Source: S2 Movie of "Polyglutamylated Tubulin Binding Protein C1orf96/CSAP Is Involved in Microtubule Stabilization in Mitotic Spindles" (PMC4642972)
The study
CSAP (centriole, cilia and spindle-associated protein) binds polyglutamylated microtubules. The authors overexpress or deplete it in cultured human cells and examine mitotic spindles, using fixed-cell staining and live imaging.

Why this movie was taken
It is one of three movies (S2 to S4) of cells overexpressing CSAP; S1 is the control without overexpression. The cells are a stable U2OS line expressing GFP-α-tubulin (green, microtubules) and H2B-mRFP (red, chromatin), transfected with a plasmid for CSAP carrying a small non-fluorescent tag (TrAP), so CSAP itself is not visible. Imaging began 12 h after transfection. Single panel, two colours merged, live fluorescence on a Nikon BioStation IM at 37 °C, one frame every 5 min. The printed clock runs from 3 h 50 min to 7 h 40 min of recording (rounds 47 to 93 of 289). Printed scale bar 10 µm.

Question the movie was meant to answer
How do microtubules and chromosomes behave over time when a cell with excess CSAP goes through mitosis?

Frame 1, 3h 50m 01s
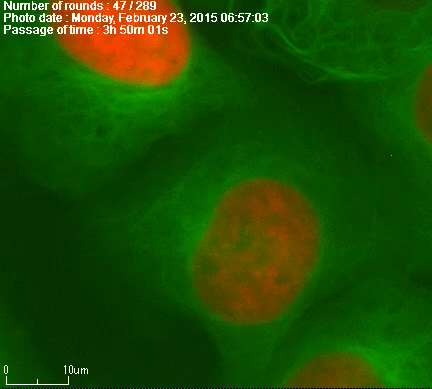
The central cell is still in interphase, perhaps late G2: its chromatin fills a smooth oval nucleus roughly 19 by 24 µm, and its H2B-mRFP is mottled around darker patches that are probably nucleoli, with no separate condensed chromosomes. Its microtubules, carrying GFP-α-tubulin, form a faint cytoplasmic array in which no spindle-pole pair is resolved; tubulin is densest along one flank of the nucleus, where the centrosome probably sits.

In a normal division, this array is dismantled, the duplicated centrosomes separate, and dynamic microtubules rebuild as a bipolar spindle. Kinetochores attach to spindle fibres, chromosomes align at the equator, and the spindle checkpoint delays anaphase until they are attached. CSAP binds polyglutamylated microtubules, a modification enriched on centrioles and spindle microtubules, so an excess could alter their stability, bundling or organization at the poles. The experiment asks whether spindle building and chromosome segregation tolerate that.

The tagged CSAP is invisible, so its level in each cell is unknown. One neighbour has thick, curved microtubule bundles, unlike the fine array of the central cell. Excess CSAP might bundle them, but cell shape or focal plane could also explain the difference. The central cell is thus the pre-mitotic baseline.

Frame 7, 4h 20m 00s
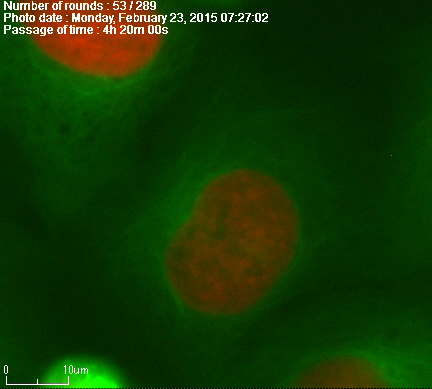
The central cell remains in interphase: its nuclear boundary is smooth, its H2B-mRFP mottled, and the probable nucleoli persist, so there is no sign yet of prophase condensation or nuclear envelope breakdown. A shallow hollow in the nucleus has become more pronounced on the flank where tubulin is densest. The microtubule array, or motors pulling along it, may be pressing on the envelope there. In other cells, centrosomal microtubules and dynein indent the nucleus before mitosis, but interphase nuclei also deform this way, and no paired centrosomes are resolved.

Both markers dim across the field by the end, so the fainter array probably reflects imaging rather than microtubule loss. The neighbour with bundled microtubules has left view. A compact, intensely tubulin-bright body has come into view beside the central cell from about 4 h. It is probably a rounded cell, whether mitotic or dying, but its chromatin is not visible enough to tell.

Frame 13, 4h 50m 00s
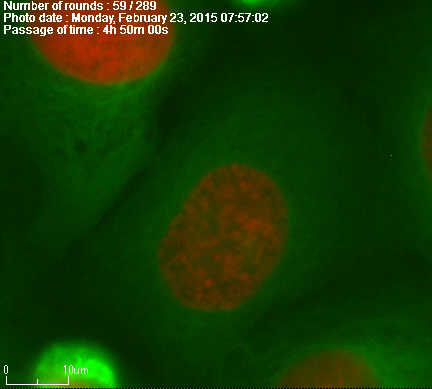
The central cell has now entered prophase. Its H2B-mRFP resolves gradually, most clearly over the last 15 minutes, from a soft mottle into coarse grains and short threads separated by darker gaps, some lining the nuclear edge. Condensin and mitotic kinases such as CDK1 are probably compacting the chromatin. Focus could sharpen the texture, but the neighbouring nuclei do not become similarly granular. The probable nucleoli are harder to pick out, as expected when they disassemble.

The nucleus keeps its oval outline and the chromosomes stay confined, so the envelope has probably not broken down. Its flank hollow has flattened, and tubulin there has become weaker and more diffuse, which suggests that the interphase array is being remodelled. By 4 h 50 min a faint tubulin spot is just visible over the nucleus, perhaps centrosomal microtubules beginning to grow above or below it. No separated pair of poles is resolved, so an effect of excess CSAP cannot yet be judged.

The tubulin-bright neighbour remains rounded, with only a trace of chromatin in view; whether it is in mitosis is still unclear.

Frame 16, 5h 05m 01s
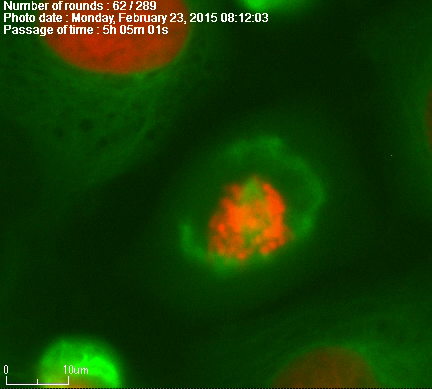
The central cell has passed through nuclear envelope breakdown and is already building a bipolar spindle in prometaphase. The tubulin patch over the still-oval nucleus is clearer at 4 h 55 min. By 5 h 00 min the nuclear outline is gone and condensed chromosomes radiate around a single, slightly elongated tubulin focus, with others lying apart. Centrosomal microtubules have probably captured chromosomes and gathered them by dynein and other motors. The focus could be two centrosomes close together or a spindle seen nearly end-on. Its position over the nucleus argues against my earlier flank location for the centrosome.

By 5 h 05 min that focus has become a spindle-shaped tubulin body about 10 µm long that tapers at both ends, so two poles are present, with the chromosomes packed around it in a mass about 12 to 14 µm across and no plate yet. The cell is rounding up.

Separately, a second tubulin population persists. Fine filaments lie near the cell margin at 5 h 00 min, and by 5 h 05 min tubulin forms a broken rim about 23 by 20 µm around the chromosomes, well inside the cell outline. It is probably made of interphase microtubules that should have depolymerised and are being drawn inward. Two other CSAP-transfected cells in the study form a similar rim at envelope breakdown, while the control cell does not, so stabilisation by excess CSAP is plausible. Out-of-focus cell edge is less likely.

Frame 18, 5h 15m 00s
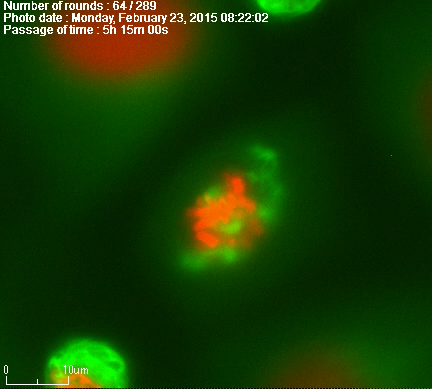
The central cell keeps its bipolar spindle in prometaphase while the leftover peripheral tubulin closes in on it. From 5 h 10 min the spindle's two poles appear as tubulin foci about 6 µm apart, with fainter fibres between them and a thick band of chromosomes across the middle. The spindle looks shorter than at 5 h 05 min, probably because its axis has tilted. Kinetochore fibres and motors are likely gathering chromosomes between the poles, but chromosomes still curve around the inner focus and jut from the band, so there is no metaphase plate.

The peripheral tubulin has not dispersed. It has vanished from one side and, on the rest of the rim, condensed into brighter patches closer to the chromosomes. Dynein may be drawing in non-centrosomal microtubules, which excess CSAP could be protecting from depolymerisation; this makes simple cell-edge blur less likely. The flat neighbours have defocused, so a higher focal plane through the rounded cell could explain part of the narrowing. Whether these patches will join the two poles or act as extra ones is not yet clear.

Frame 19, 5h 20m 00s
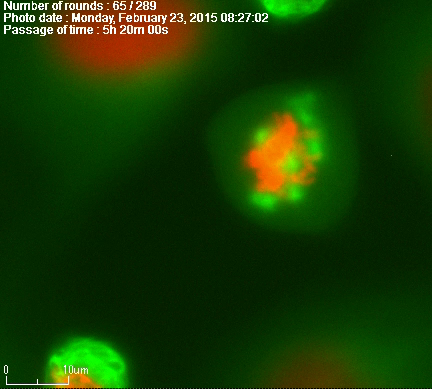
The central cell's spindle is now becoming multipolar, because extra foci are added to the two poles it already had. The patchy peripheral tubulin has condensed within 5 minutes into compact, brighter foci against the chromosomes. With the original pair, still about 6.5 µm apart across the thick chromosome band, there are now about five or six. Fainter chromosomes lie between the inner focus and those on the outer side, as if held by more than one pole.

Dynein and NuMA, which together carry microtubule minus ends toward other minus ends in vitro [PMC11812572], probably gather microtubules into these foci. Because the foci condense from the rim and not by splitting of the original poles, they probably arise from non-centrosomal microtubules, which excess CSAP may have kept stable. Extra centrioles carried within the patches would look similar, and no centriole marker is present. Better focus may add to the sharpness, but not to the inward move of the patches relative to the chromosomes.

The whole cell has also shifted about 13 µm while its neighbours stayed put, consistent with the weak adhesion of a rounded mitotic cell.

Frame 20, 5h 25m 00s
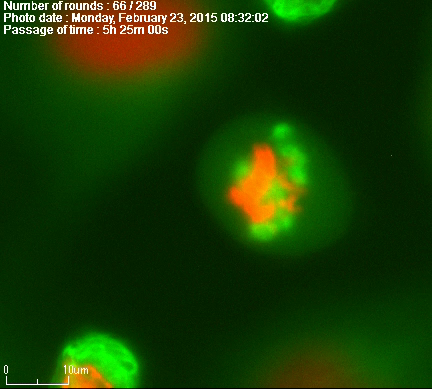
The central cell is keeping its multipolar spindle, and its chromosomes are now sorting among the poles. The main H2B-mRFP mass has narrowed into a denser, crisper band, while chromosomes on the far side of the inner focus form a thin, angled branch joined to it. Kinetochore fibres from different pole pairs are probably each pulling chromosomes to their own equator, giving a branched plate instead of a single one.

The tubulin foci have not clustered into two. The original pair stays about 6 µm apart, the two at one end of the band remain distinct though less sharply separated, and the diffuse outermost patch has become a compact focus. Beside it, tubulin has lengthened into a strip, perhaps foci beginning to merge. In other cells, dynein and the kinesin HSET cluster extra poles; here that is at most partial.

There is no anaphase. The study's control cell separated its chromosomes 20 to 25 minutes after envelope breakdown, about the time this cell has now reached, so it is too early to call a checkpoint delay.

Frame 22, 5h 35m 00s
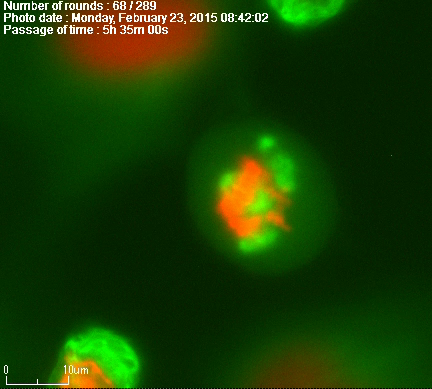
The central cell is drawing some of its extra poles together, but its spindle remains multipolar. The two tubulin foci at one end of the chromosome band had closed up into a short bar by 5 h 30 min, though two lobes can still be made out in it at 5 h 35 min, and the uneven strip on the far side has consolidated into one elongated body. The outermost focus stays separate, and the original pair remains about 6.5 µm apart, leaving roughly five tubulin masses. Dynein or HSET probably pulled the nearest foci together. Crosslinking by excess CSAP could contribute, and rotation of the spindle could make some foci overlap.

Chromosomes have not resolved into one plate. The main band has broadened and bends around the inner focus, while separate arms project on that focus's other side, consistent with competing pulls from several poles. The H2B-mRFP overlapping the strip has largely cleared, so chromosomes there may have moved toward the branch. With no anaphase about 35 minutes after envelope breakdown, the checkpoint may still be active, but a delay is not yet established.

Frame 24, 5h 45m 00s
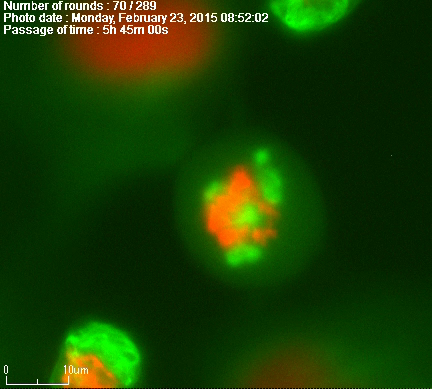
The central cell is holding its multipolar spindle in a near-steady state, and extra-pole clustering has stalled. The same five tubulin masses keep their layout while the whole cell drifts about 2.5 µm. The original pair stays 6 to 7 µm apart, and the outermost focus remains distinct from the elongated strip. The bar at the end of the chromosome band keeps its two lobes, so its foci are adjacent, not fused. Balanced pushing and pulling between poles, or crosslinks stabilised by excess CSAP, could hold them apart.

Chromosomes change more. The arms beyond the inner focus shorten from outward spikes into a ragged arc, so chromosomes now nearly encircle that pole. Its kinetochore fibres, opposed by those of surrounding poles, are probably drawing them into this curved equator, although tilt could contribute. About 45 minutes after envelope breakdown there is still no anaphase, which is compatible with checkpoint activity but does not prove a delay.

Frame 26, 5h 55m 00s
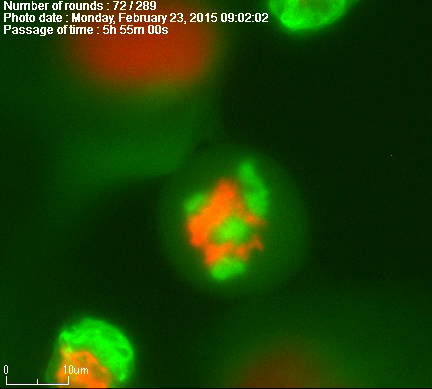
The central cell resumes clustering its extra poles, so my reading that clustering had stalled was premature. By 5 h 50 min the outermost tubulin focus touches the elongated strip, and at 5 h 55 min they remain one continuous, lobed body. The end bar also looks more compact, leaving about four tubulin masses. Dynein or HSET probably slid neighbouring microtubule arrays together, though a slight tilt could also close the gap. The original pair stays about 7 µm apart, so attraction seems to win only between close neighbours.

The chromosomes now sort into clearer plates. H2B-mRFP clears from around the inner focus, leaving a dense band facing its original partner, a second band facing the end bar and a short arm toward the strip. Each is probably an equator between the inner pole and one neighbour, so a kinetochore could attach to more than two poles. About 55 minutes after envelope breakdown no plate has split, consistent with continued checkpoint activity.

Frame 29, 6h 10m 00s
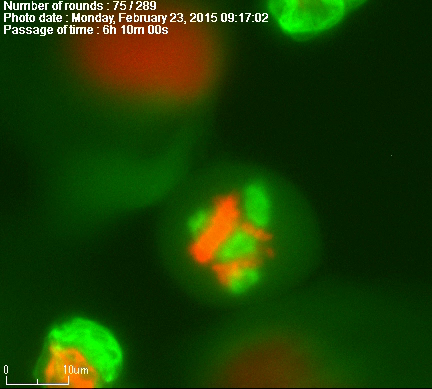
The central cell is refining its multipolar spindle into distinct equators while the remaining poles stay apart. The main H2B-mRFP band straightens and narrows by 6 h 05 min into a compact plate about 12 µm long, and by 6 h 10 min a gap opens between it and the second band. Its kinetochores have probably become bioriented between the inner pole and its original partner, still about 7 µm apart. The inner tubulin mass, now wedge-shaped with a broad side along this plate, looks like a half-spindle of kinetochore fibres.

The outermost focus and strip now form a smooth oval, shortened from about 9 to 7 µm, which supports true coalescence, perhaps by dynein or HSET, although rotation could foreshorten it. Four tubulin masses remain.

Alignment is uneven: the band facing the end pole stays ragged and overlaps its tubulin, and a few chromosomes lie at the outer edge. About 70 minutes after envelope breakdown there is no anaphase, while the study's control cell separated its chromosomes within 25 minutes. Mitosis is therefore long for this line, and these chromosomes could be sustaining checkpoint signalling.

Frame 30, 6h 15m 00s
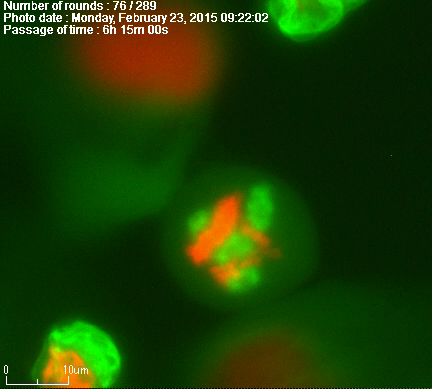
The central cell is holding its four-pole spindle in metaphase-like balance, with no anaphase about 75 minutes after envelope breakdown. The main plate stays a single dense bar about 12 µm long between the inner pole and its original partner. Neither those poles nor the oval mass formed by coalescence moves appreciably relative to the others, so clustering makes no visible progress.

The less orderly chromosomes still shift. The short arm facing the oval mass now reaches almost to the outlying chromosomes, which form a thin outward projection, while the band facing the end pole looks looser and more broken. Kinetochores there may be detaching and reattaching among competing poles, through Aurora B error correction, and any that lack stable attachment would keep the checkpoint active. The inner tubulin mass looks more lobed, perhaps as its fibres divide between equators, but its slight softening, shared by the other poles, suggests a small focus change, so I would not read the dimmer tubulin as microtubule loss.

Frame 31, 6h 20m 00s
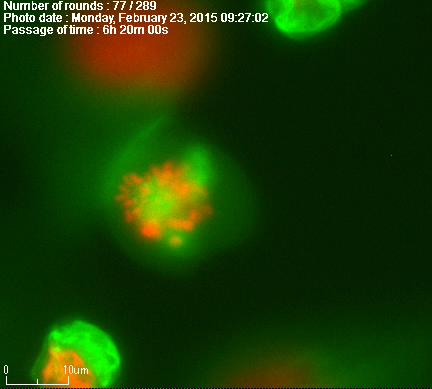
The central cell has probably rolled its spindle, so the main plate, edge-on 5 minutes ago, is now seen nearly face-on. The dense 12 µm bar is replaced by a rosette 12 to 15 µm across, with chromosome arms pointing outward around diffuse tubulin. This fits kinetochores held near the spindle axis while arms splay outward, and the central tubulin would be one pole, or the original pair superimposed. The whole cell has also moved about 12 µm, as weakly attached mitotic cells can.

The oval tubulin mass keeps its place beside the chromosomes, so the fewer distinct poles probably reflect tilt and softer focus, not sudden clustering. A separate chromatin spot overlies faint tubulin near the former end pole, so some chromosomes probably remain outside the main plate.

The plate could instead have scattered through lost attachment or cohesion, but the orderly ring favours rotation. About 80 minutes after envelope breakdown, no separating chromosome sets are visible, although separation along the viewing axis would be hard to detect.

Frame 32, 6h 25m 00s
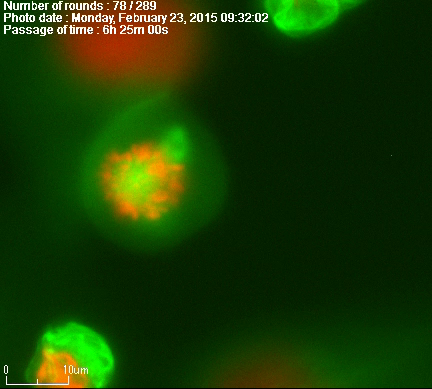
The central cell is holding its chromosomes in the end-on ring, so the rosette is a stable arrangement and not a plate caught while scattering. The ring has become more even, tightening from about 15 to 13 µm at its widest, and its arms still point outward around diffuse central tubulin, which supports rotation over cohesion loss. The separate chromatin spot near the former end pole is no longer distinct. Its chromosomes may have been carried into the ring by kinetochore fibres or CENP-E, but slight tilt or softer focus could also merge them.

The oval tubulin mass stays pressed against the ring's rim as the whole cell moves about 5 µm and its outline becomes rounder. An extra pole therefore probably remains tethered to the chromosomes, off the main spindle axis, without being drawn into either main pole. About 85 minutes after envelope breakdown no separating sets are visible, consistent with continued checkpoint activity, though this view could hide an early split.

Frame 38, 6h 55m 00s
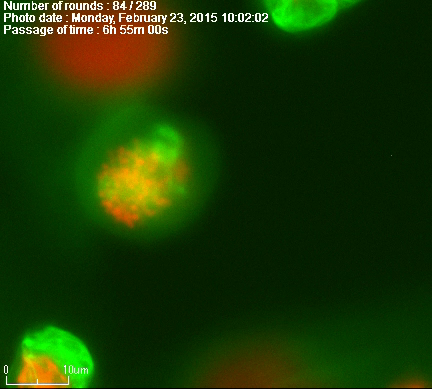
The central cell is losing its orderly chromosome ring, so the rosette I called stable was transient. It persists until about 6 h 35 min, then opens on the side away from the oval tubulin mass. By 6 h 45 min chromosomes overlie its former tubulin-filled centre, and a dimmer group lies apart beyond a strip of tubulin. The spindle has probably tilted again, overlapping its several equators, although competing poles or cohesion fatigue during prolonged metaphase could also scatter chromosomes.

The oval mass becomes lobed, then a curved loop with a dim middle by 6 h 55 min, while a small tubulin spot appears near the separate chromosomes. My coalescence reading was therefore probably too simple: dynein or HSET may have drawn these foci together without fusing them, and excess CSAP might hold them as bundles.

About 115 minutes after envelope breakdown, the cell stays round with no clear chromosome segregation or furrow, consistent with a mitotic delay, though anaphase along the viewing axis remains possible.

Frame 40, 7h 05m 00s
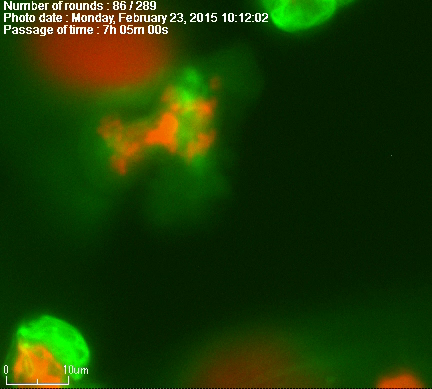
The central cell has probably left its long metaphase and is dividing in a multipolar anaphase, about 2 hours after envelope breakdown. By 7 h 00 min its chromosomes split into unequal groups, with a smaller set moving toward the lobed tubulin mass and tubulin filling the gap. This suggests that sister cohesion has been cut by separase and that the extra pole is a working one.

By 7 h 05 min H2B-mRFP stretches over about 19 µm: one cluster on one side, several around a tubulin strip on the other, an isolated fragment, and a dense mass joined to the first cluster by a chromatin bridge. Merotelic kinetochores, pulled by two poles, could leave chromosomes lagging there. The round cell has become lobed, with deep notches on both sides of the bridge, probably RhoA-driven furrows between spindle domains.

The scattering at 6 h 55 min may thus have been early anaphase, not just tilt. Checkpoint satisfaction or slippage could explain the exit; blebbing of a dying cell is a less likely alternative.

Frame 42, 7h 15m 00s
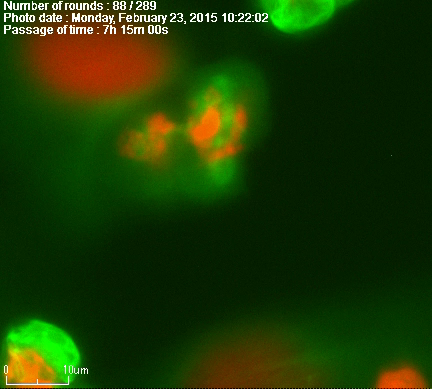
The central cell has drawn its broad chromatin bridge out into a fine thread and is moving into a lopsided late anaphase or telophase. By 7 h 10 min the dense mass has separated from the smaller chromosome cluster and stayed with the larger group, leaving a gap of 2 to 3 µm crossed by a thin strand of tubulin. The tubulin is probably midzone microtubules bundled by proteins such as PRC1. Weak H2B-mRFP lies along the same strand, so some chromatin still spans the gap. Most merotelic attachments have thus probably released or been overpowered, but a chromosome arm or unresolved DNA may remain stretched.

The two sides hardly move farther apart, so chromosome-to-pole movement is nearly over. In the larger group, chromosomes curve around central tubulin, with tubulin patches at both ends, so several poles probably share this side. Its unequal chromatin makes aneuploid daughters likely.

The notch on one side of the strand persists, but the other has filled with continuous cytoplasm. My reading of furrows on both sides was too firm: one may have regressed, or lobes may now overlap.

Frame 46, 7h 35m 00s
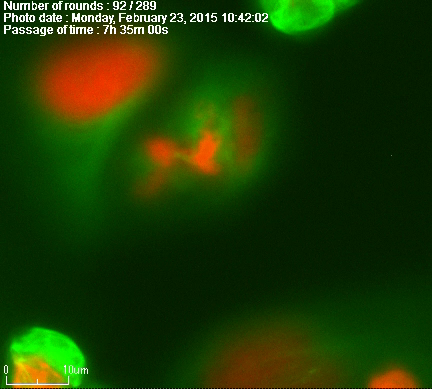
The central cell is moving through telophase with its chromatin resolved into at least three masses. The curved chromosomes that joined the larger group have separated by 7 h 30 min into a compact inner mass and a smooth, dimmer band about 10 µm long, with tubulin between them; a faint, ring-like body lies beside the inner mass. This supports several poles having shared that side. The smoother contours could mark nuclear envelope reassembly, and the small body could become a micronucleus, but softer focus also smooths chromatin and no envelope marker is present.

The small cluster and inner mass stay about 7 µm apart, so spindle elongation there has stalled; in the study's control cell the sister sets lay about 15 µm apart within 5 minutes of first separating. Their tubulin strand sharpens into a thin bundle, probably a compacted midzone, while the chromatin thread along it thickens, tapering in from both ends by 7 h 35 min. Unresolved DNA therefore probably still spans the gap and may be resisting separation. The bright tubulin patches fade, probably through spindle disassembly plus defocus. Cytoplasm still appears continuous beside the strand, so complete cytokinesis is not shown.

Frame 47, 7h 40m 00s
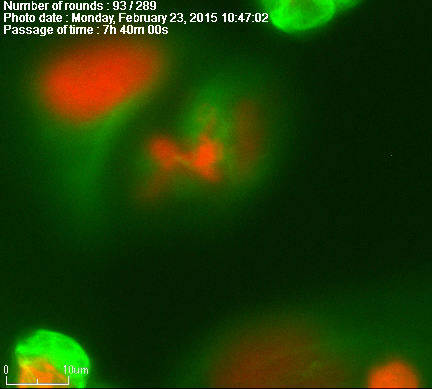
The central cell is stalled in telophase with its chromatin still joined across the division plane. The small cluster and inner mass remain about 7 µm apart, and H2B-mRFP now tapers more continuously into the tubulin strand between them. This strengthens the case for a chromatin bridge, perhaps from merotelic or incompletely resolved chromosomes, although overlap in projection could thicken it. The ring-like body now appears linked to the inner mass by a short chromatin thread, so it may be a chromosome loop instead of the separate micronucleus I suggested.

The outer band stays apart and dim, and a second dim group trails from the small cluster, so the chromatin remains unequally divided. No furrow cuts through the bridge, leaving cytokinesis and the number of daughters unresolved. In a CSAP-transfected culture, this cell went from a bipolar spindle that gained extra poles, through about two hours of mitosis, to probable missegregation; its own CSAP level is unseen, and one cell alone cannot establish the cause.

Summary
In mitosis, a cell replaces its interphase microtubules with a spindle. Kinetochore fibres align chromosomes, the checkpoint restrains anaphase, and the poles determine how many ways the chromatin separates. The central cell was in interphase at 3 h 50 min and prophase by 4 h 50 min, and its nuclear envelope broke down by 5 h 00 min. It first built a bipolar spindle, about 10 µm long at 5 h 05 min. Around it, a rim of peripheral tubulin persisted, moved inward and condensed beside the chromosomes, giving five or six tubulin foci, the original two poles included, by 5 h 20 min. Neighbouring foci drew together, leaving about four masses by 5 h 55 min, with chromosomes on several equators. Dynein, HSET and CSAP crosslinking are plausible but unseen agents. The main plate tightened by 6 h 10 min, then appeared as an end-on ring from 6 h 20 min, probably because the spindle rolled. The ring broke up by 6 h 55 min. By 7 h 00 min, about two hours after envelope breakdown, chromosomes split into unequal groups. At 7 h 40 min at least three chromatin masses remained, two joined by a probable bridge that never fully cleared, without demonstrated cytokinesis.

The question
The movie answers this partly. It clearly shows that this cell, from a CSAP-transfected culture, added extra tubulin foci to a bipolar spindle (5 h 05 min to 5 h 20 min), clustered them incompletely while chromosomes occupied several equators (5 h 55 min to 6 h 15 min), and separated its chromatin unequally after prolonged mitosis (7 h 00 min to 7 h 40 min). The control cell in S1 formed no peripheral rim, kept two poles and separated its chromosomes 20 to 25 minutes after envelope breakdown. The cells in S3 and S4 formed a similar rim and extra foci and stayed rounded for more than four hours, so the early defect recurs in CSAP-transfected cells. The onset of anaphase is uncertain: the scattering at 6 h 55 min could be tilt or early separation. Tilt and defocus also blur the pole count and final partition. CSAP is invisible and these are four cells, so causation requires expression measurements and many cells.

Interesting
1. Peripheral tubulin moved inward and condensed into foci between 5 h 05 min and 5 h 20 min, around a spindle that already had two poles. Extra poles may therefore arise from surviving non-centrosomal microtubules, not from splitting of the original poles. Confidence is high for the origin in the rim, which recurs in S3 and S4, and moderate for the lack of centrioles, because no centriole marker is present. Imaging centrin, pericentrin and EB3 together, with and without dynein inhibition, would distinguish acentriolar poles from extra centrioles or fragmented pericentriolar material.

2. The cell left mitosis while probably still multipolar. Multipolar attachments may have satisfied the checkpoint, or it may have slipped. Visible separation favours true anaphase, but confidence is low to moderate. In colorectal cancer cells, merotelic attachments are more frequent in multipolar than in bipolar prometaphases [PMC2719800], so merotely is a plausible source of the bridge. Live Mad2, cyclin B1 and separase reporters would test the exit; bridge DNA and kinetochore staining would show whether merotely caused the bridge.

3. Two compact neighbours kept intensely bright tubulin bundles from 5 h 20 min to 7 h 40 min, one capping its chromatin. They may express more CSAP and have hyperstable microtubules, or be dying. The persistence is clear; the cause is a guess. Staining for the CSAP tag, polyglutamylated tubulin and cleaved caspase-3, plus nocodazole or cold resistance, would separate these.

